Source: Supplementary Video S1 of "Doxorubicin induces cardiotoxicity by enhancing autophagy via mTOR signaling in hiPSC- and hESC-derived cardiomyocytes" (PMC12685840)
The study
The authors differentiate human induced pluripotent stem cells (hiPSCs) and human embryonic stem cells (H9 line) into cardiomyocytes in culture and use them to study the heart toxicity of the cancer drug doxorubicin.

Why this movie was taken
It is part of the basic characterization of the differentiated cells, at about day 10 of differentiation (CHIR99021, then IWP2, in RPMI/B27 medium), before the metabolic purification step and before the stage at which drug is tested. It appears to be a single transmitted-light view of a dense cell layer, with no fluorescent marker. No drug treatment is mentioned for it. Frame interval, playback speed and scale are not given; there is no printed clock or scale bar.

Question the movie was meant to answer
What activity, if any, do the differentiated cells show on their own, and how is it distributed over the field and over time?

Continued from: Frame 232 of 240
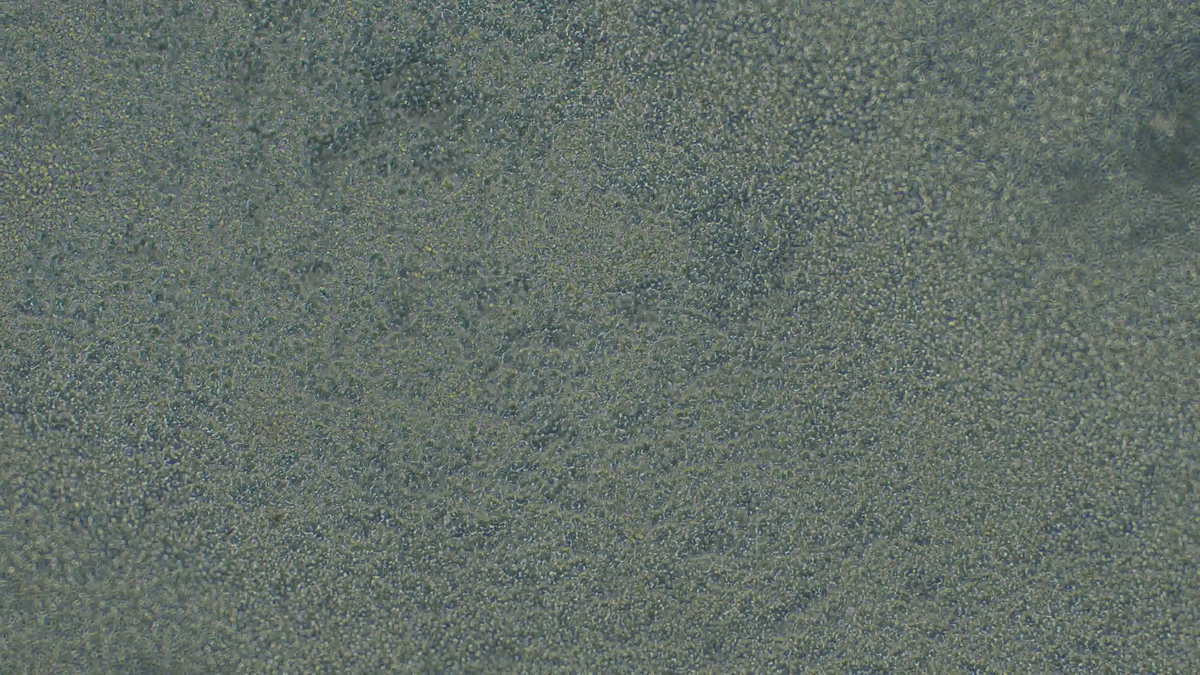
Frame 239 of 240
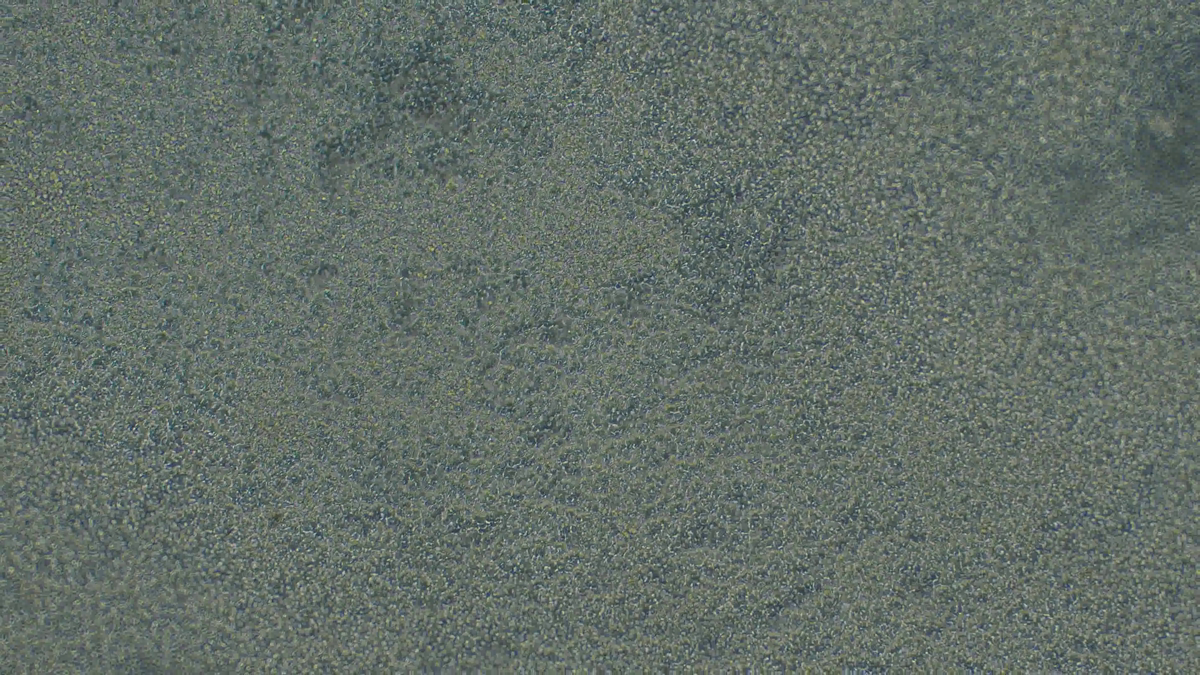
The seventh contraction crosses from the upper left to the centre. Cells around the upper-left patch finish their outward movement at about frame 234, reverse and move quickly inward, while the central patch is pulled back toward them and slightly upward, reaching its limit at about frame 238. The tissue between is squeezed from both sides. The lower right has begun to be drawn after it, and the upper right stays still.

Convergence of this kind fits active pull within that tissue better than drag from farther left. The delay between the patches is the same as in the other beats, so the contraction still travels in the same direction at the same pace.

Seven contractions about 38 frames apart, with no skipped or failed beat, support spontaneous pacing, probably one rhythm that enters from the upper left and is shared through gap junctions. The nearly still upper right could be non-muscle, uncoupled or firmly anchored. The movie ends about here, with the contraction still to reach the lower right; rate and pacemaker site remain unknown.

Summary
This dense sheet of stem-cell-derived cells beats spontaneously, and each beat crosses it as a travelling contraction. In cardiomyocytes generally, depolarisation opens calcium channels, stores release more calcium, and actomyosin shortens; SERCA and Na⁺/Ca²⁺ exchange then lower calcium, allowing recoil. Gap junctions pass the excitation on. None of these molecules is visible here; displacement is the evidence.

Seven contractions enter from the upper left and move toward the lower right. Each region is first drawn back toward the muscle already contracting behind it, then carried forward past its resting position, and then slides back. Cells around the upper-left patch reach their outward limit at about frames 5, 43, 81, 119, 158, 196 and 234, and the central patch about four to five frames later each time. From the far left to the lower right the delay is about 13 frames, a third of the cycle. Relaxation follows in the same order, and the sheet rests for several frames between beats. The upper-right corner hardly moves. The first beat is under way when the movie opens, and the seventh has not reached the lower right when it ends.

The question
The movie answers most of the question. The cells contract rhythmically, and no stimulus is described, so the beating is probably spontaneous. The beats come about 38 frames apart, with no skipped beat and almost the same size each time. Activity covers most of the field, including the lower right, but not all at once: at frame 52, for example, the far left is relaxing, the tissue between the patches is at its shortest and the lower right is still being pulled. The still upper right and the opposite movements elsewhere rule out stage shift.

Motion does not map muscle, because passive cells can be dragged and anchored muscle can look still. The rate in beats per minute, true wave speed, pacemaker site and cardiomyocyte fraction remain unanswered, since time and scale are not given and one frame in three repeats the one before.

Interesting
First, the contraction travels in the same direction at the same pace in all seven beats. Conducted excitation is the best explanation, because the delay grows steadily with distance while the movement is as large at the centre as at the upper left. Conduction is known to be slow in young human cardiomyocyte sheets, about 35 mm/s at day 18 (PMC5339708). I am confident of the order and fairly confident of its cause; elastic loading could add to the delay. Calcium or voltage imaging, then blebbistatin to stop contraction, would separate the two.

Second, the two sparse patches are stretched by 2 to 3% in area as each contraction arrives but hardly shorten, while dense tissue between them shortens by about 5 to 6%. The patches may contain fewer or weaker cardiomyocytes and be moved mainly by their neighbours. The difference repeats in every beat, its cause is unknown, and the averaging is coarse. Troponin T staining of the same field would test it.

Third, the upper right hardly moves although the contraction passes beside it. It could be non-muscle, electrically uncoupled or firmly attached. Calcium imaging followed by troponin T and connexin 43 staining, plus traction force microscopy, would distinguish these.

